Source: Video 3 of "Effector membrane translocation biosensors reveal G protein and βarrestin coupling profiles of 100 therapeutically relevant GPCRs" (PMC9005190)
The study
The authors build bioluminescence resonance energy transfer (BRET) sensors for G protein activation and test them in cultured human cells expressing various receptors.

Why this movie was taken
It tests whether a sensor designed for G12/13 can be imaged in living cells. HEK293 cells express the receptor TPαR, Gα13, the G12/13-binding domain of PDZ-RhoGEF fused to the luciferase RlucII (energy donor), and rGFP-CAAX (acceptor anchored at the plasma membrane). BRET depends on donor and acceptor being close together. Cells were imaged before and after adding the agonist U46619 (100 nM); the moment of addition is not given. Single panel. Colour is the BRET ratio (acceptor counts over total counts, range 0.0 to 0.5), from black/purple/blue (low) to red/white (high); brightness is total luminescence. 60x objective; field 137 × 137 µm; 100 s between frames, with images repeated in the file (about 15 distinct). No clock or scale bar is visible in the first and last frames.

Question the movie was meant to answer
Does the BRET signal change after the agonist is added and, if so, when, where in the cells and in which cells?

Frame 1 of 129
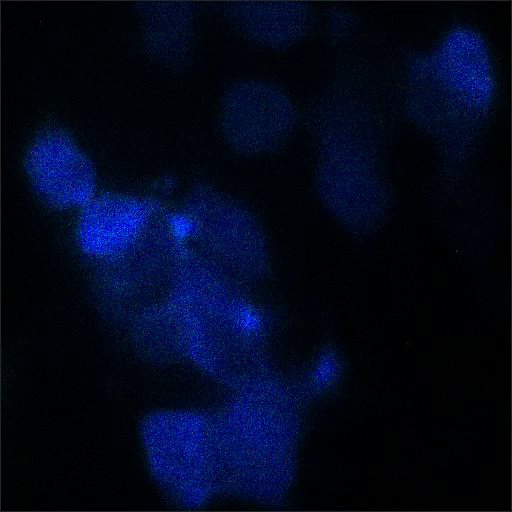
The thromboxane receptor TPαR switches on Gα13 at the plasma membrane: an agonist-bound receptor makes Gα13 release GDP and bind GTP. In ordinary cells, active Gα13 then engages RhoGEFs such as PDZ-RhoGEF, which activate RhoA and, through it, actomyosin contraction. Here the G12/13-binding domain of PDZ-RhoGEF, carrying the luciferase RlucII, serves as the reporter. If active Gα13 draws it from the cytosol to the membrane, the donor comes close to rGFP-CAAX and BRET should rise, most clearly at cell edges. U46619, a stable thromboxane mimetic, tests this.

The sensor now appears to be at rest. Every visible HEK293 cell has a low ratio, and luminescence fills the cell bodies without a distinct rim, as expected if most of the donor domain is cytosolic and Gα13 is largely inactive. This fits the state before agonist, though the frame cannot prove the timing. Cells differ greatly in luminescence while their ratios stay similarly low, so the brighter cells probably contain more donor, or more of their volume is in focus, rather than more active Gα13. The small bright bodies on the cluster also have low ratios; they may be rounded protrusions or cell fragments rich in donor.

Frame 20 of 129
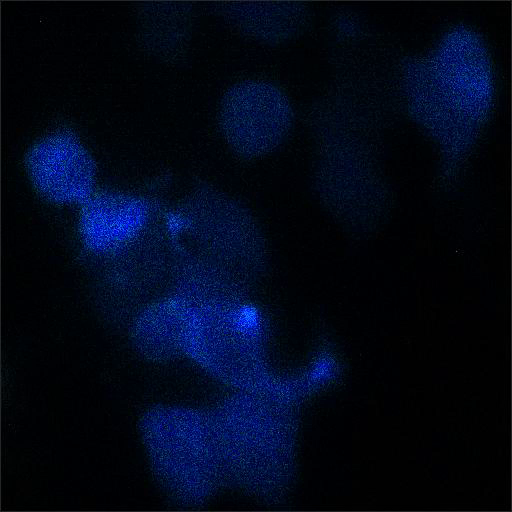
Gα13 still shows no clear sign of activation: over about two image intervals, roughly 200 s, the ratio stays low in every cell and no edge or cell-cell contact stands out, so most of the PDZ-RhoGEF domain probably remains away from the membrane. The scattered, slightly higher-ratio pixels are spread through the cell bodies and are most easily explained by photon noise.

The cells are not static, but they change in opposite directions. A lobe in the middle of the cluster becomes rounder and better defined, and it and the isolated round cell gain about a third in luminescence; the isolated cell pair brightens in its tapered part. The elongated cell loses over 40% of its luminescence, other faint cells dim too, and the field as a whole loses about 13%. With the ratio unchanged, some cells are probably moving into the focal plane and others out of it while luciferase substrate is used up; ordinary HEK293 shape changes may add to this. RhoA-driven contraction could also round cells, but nothing here ties the rounding to Gα13. The lack of response fits a pre-agonist baseline, or a response too early or weak to see.

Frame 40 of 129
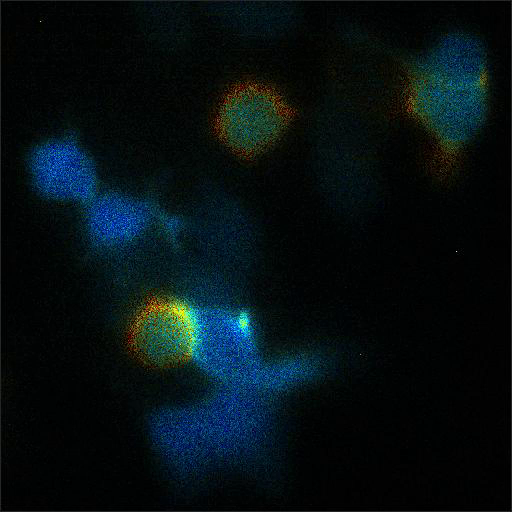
Gα13 now appears to be active at the plasma membrane of a subset of cells. The ratio rises within one image interval, about 100 s, after a nearly unchanged baseline, so U46619 was probably added just before. The ratio is highest around the rims of the isolated round cell and the lobe in the cluster, and along one flank and the tapered end of the cell pair. This is where GTP-bound Gα13 should recruit the PDZ-RhoGEF domain close to rGFP-CAAX. The smaller rise over cell interiors probably combines out-of-focus membrane above and below with remaining cytosolic donor.

The other cells, including strongly luminescent ones, also step up in the same interval, but only slightly: their ratio roughly doubles on the movie's scale without a distinct rim, while responder rims rise about tenfold. This could be weak recruitment, but stray light from the responders or a change in detection at addition could produce it too. Donor alone is not enough for a strong response; these cells probably have too little receptor, Gα13 or acceptor, as expected if transfection was uneven. A small bright body on the responder's neighbour rises more, perhaps because it is rich in membrane.

The lobe is evidently a separate, responding cell. It had already rounded before the ratio rose, so its rounding cannot be credited to this activation. Low-ratio cells at the base and far end of the cluster are meanwhile starting to draw in.

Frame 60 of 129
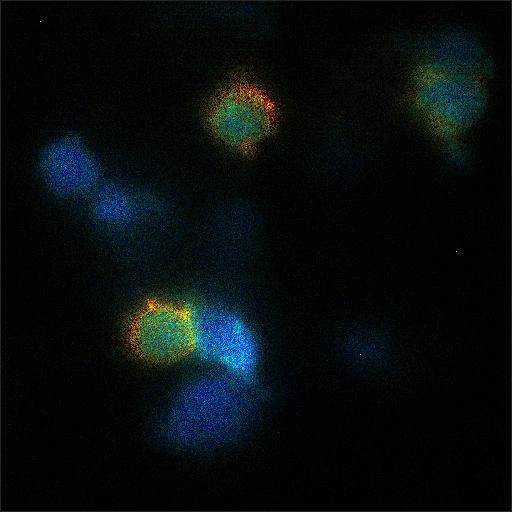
Gα13 remains active in the same cells about 200 s later, so the response is sustained, with no new strong responders. The isolated cell and the responding cluster cell keep a high ratio at their edges, where the PDZ-RhoGEF domain probably stays bound to active Gα13. The isolated cell's rim, nearly even at first, is now clearly stronger on one side, and the cluster cell carries a small, high-ratio bump, perhaps a bleb pushed out by cortical contraction. The cell pair draws in its tapered end. Its edge peak falls, but the ratio averaged over the responding cell rises slightly, so the signal is probably being redistributed as the cell changes shape rather than shut off.

Low-ratio cells contract too. The responder's neighbour pulls in its long process and loses about 40% of its area, the broad cell becomes a compact oval of less than half its former area, and the cell at the far end of the cluster shrinks by more than a quarter, mostly within the first 100 s. In HEK293 cells carrying another RhoA-coupled receptor, agonist causes RhoA- and ROCK-dependent rounding that peaks at about 5 min (PMC9504244), so U46619 may be activating endogenous RhoGEFs in these cells, or Gq-driven calcium signalling. They may therefore have receptor but too little rGFP-CAAX to report it well, though medium disturbance or refocusing could contribute.

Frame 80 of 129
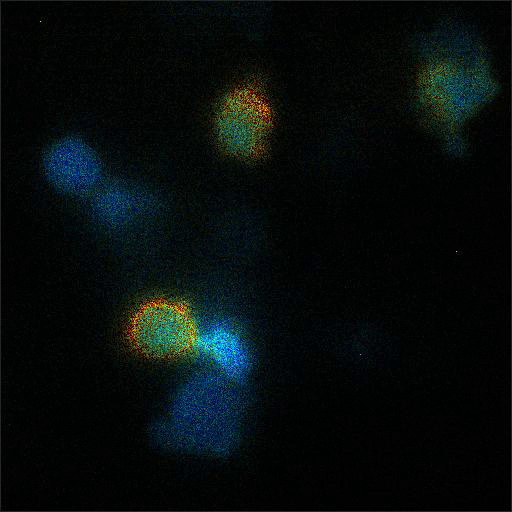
Gα13 stays active at the membrane of the responding cells, now about 400 s after the rise was first seen. In the cluster cell the high-ratio rim becomes smoother and almost continuous, so the PDZ-RhoGEF domain is probably held all around the membrane. Its small bump is gone within 100 s, as expected of a retracting bleb. The isolated cell narrows while its highest ratio stays on the same side and its interior ratio climbs further, perhaps because more membrane lies above and below the focal plane as it becomes compact. The cell pair keeps a weaker, one-sided signal. Lasting U46619 stimulation could sustain this. PDZ-RhoGEF shows no measurable acceleration of GTP hydrolysis by Gα12/13 in vitro, and its complex with Gα13 dissociates slowly in cells stimulated through TPα (PMC9700851), so binding should not end the signal quickly.

The bright low-ratio neighbour keeps contracting, leaving a narrow bridge to the responder. Its own ratio edges upward as it shrinks; weak recruitment is possible, but overlapping light and a thicker, rounder shape could also do this. The broad low-ratio cell pushes out a small lobe but does not spread again: its area stays at about 40% of the value before the response. The far-end cell also stays small. Contraction of these low-ratio cells is therefore lasting, like the responders' signal, which fits continuing agonist action but does not prove it.

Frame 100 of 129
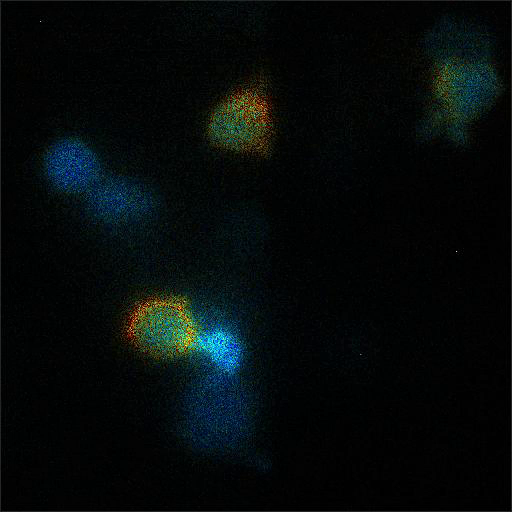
Gα13 stays active at the membrane about 600 s after the rise was first seen, still with no new strong responders, so most of the PDZ-RhoGEF domain recruited in these cells is probably still bound. The responding cells have not frozen in a contracted state. The isolated cell goes from oval to fan-shaped, drawing out a corner on its high-ratio side, and the cluster cell pushes out a small high-ratio corner beside its neighbour. The cluster cell's rim is strongest on the side away from that neighbour and thinner along its lower side, much as it was 200 s earlier. Uneven membrane, focus or local Gα13 activity could explain this steady unevenness.

In the cell pair, the high-ratio region shrinks toward one flank of one cell while its partner stays low. The ratio averaged over the responding cell barely falls, so Gα13 there has not switched off; rounding, focus or slight deactivation could each narrow the strongest zone. The broad low-ratio cell withdraws its side lobe and extends a thin process opposite while its body stays compact, so local protrusion can occur without a strong sensor response.

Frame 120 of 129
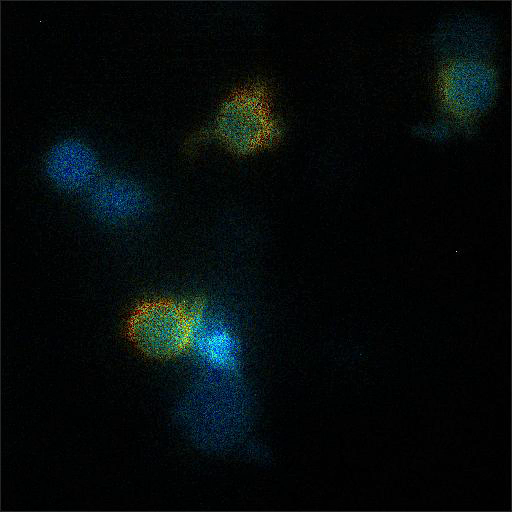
Gα13 remains active at the membrane of the same cells about 800 s after the rise was first seen. Rim ratios are slightly lower in places, but TPαR signalling has not visibly shut off. The responders are now extending membrane. The isolated cell first rounds its body, then within the last 100 s sends a thin process past its former edge and bulges on the opposite side. Raised ratios in both suggest that the sensor domain is near membrane there too. The cluster cell's small corner grows into a lobe toward its neighbour; its intermediate ratio may include the neighbour's overlapping light. RhoA usually favours contraction, so these protrusions probably reflect local Rac/Cdc42-driven actin assembly or pressure-driven bulging.

In the cell pair, the responder rounds up and keeps its high ratio on the same flank, about as strong as 200 s earlier though over a slightly smaller area. The process at its base has a ratio close to that of the low-ratio partner despite being thin and membrane-rich, so it probably belongs to a cell lacking an effective sensor response. Low-ratio neighbours stay near the small raised level they reached at onset and show no clear high-ratio rim; they also remain contracted.

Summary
When U46619 activates TPαR, Gα13 should bind GTP and recruit the RlucII-tagged PDZ-RhoGEF domain to the plasma membrane, where rGFP-CAAX accepts its energy. For roughly the first 300 s, the ratio is low throughout all cells, including those that later respond, so basal recruitment is small. By about 400 s (frame 40), after a rise within one 100 s interval, the isolated cell, one cluster cell and one cell of the pair carry a high ratio, strongest at their edges. All other measurable cells step up at the same time, but only slightly and without a distinct rim. The high signal persists to about 1200 s (frame 120), roughly 800 s after onset, though the high-ratio area of the pair's responder roughly halves. Sustained binding of the domain to active Gα13 is the likeliest explanation, probably with agonist still present. Around onset several cells contract, low-ratio ones included, and the low-ratio cells that can be followed stay contracted. Later, the responders extend processes or lobes despite the persistent signal, so this Gα13 readout does not simply dictate cell shape. The elongated cell and other faint cells fade from the start, about half of the elongated cell's loss coming before onset, so focus and falling luminescence explain much of it.

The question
BRET clearly changes: it is low in frames 1 and 20, high by frame 40, and still high in frames 60 to 120. The rise is strongest at the plasma membrane and weaker over cell interiors, and is large in about three cells; the others, including bright ones, only about double their low ratio on the movie's scale. Luminescence falls steadily across the onset without a matching step, so the large jump is not a brightness effect. The movie therefore answers when in the recording, where and in which cells. It answers only partly whether the agonist caused the change: addition is unmarked, so the delay cannot be measured, and no vehicle, antagonist or Gα13-lacking control is shown. The sharp onset after a nearly stable baseline, together with contraction in many cells, makes U46619 the likely cause. The sensor can be imaged in living cells, but a weak response cannot be equated with inactive Gα13.

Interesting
1. Strong and weak responders separate sharply, although their baselines look alike. Uneven expression of receptor, Gα13 or acceptor is the likeliest reason (moderate confidence); contraction of low-ratio cells hints that some have receptor. The small shared step could be weak recruitment, stray light or a detection change; a low-ratio cell in the study's dopamine movie makes a similar one. Imaging rGFP directly, staining for TPαR and Gα13, and adding vehicle to cells without rGFP-CAAX would separate these.

2. The isolated cell responds almost evenly around its rim at first, then keeps its strongest signal on the same side from about frame 50 to frame 120 while its shape changes. Gα13 activity could be polarised, but folded membrane, focus or uneven acceptor could look the same (low confidence). Confocal imaging with a membrane marker, and comparison with a constitutively membrane-tethered donor, would test this.

3. Responders push out membrane while the sensor signal persists. RhoA output may adapt, or be local, or the overexpressed domain may keep Gα13 from endogenous RhoGEFs (low to moderate confidence). RhoA and Rac biosensors at several sensor-expression levels could distinguish these. Adding a TPαR antagonist late would show whether the signal needs continuing receptor activity; the slow dissociation of PDZ-RhoGEF from Gα13 in cells stimulated through TPα (PMC9700851) means it could outlast it.

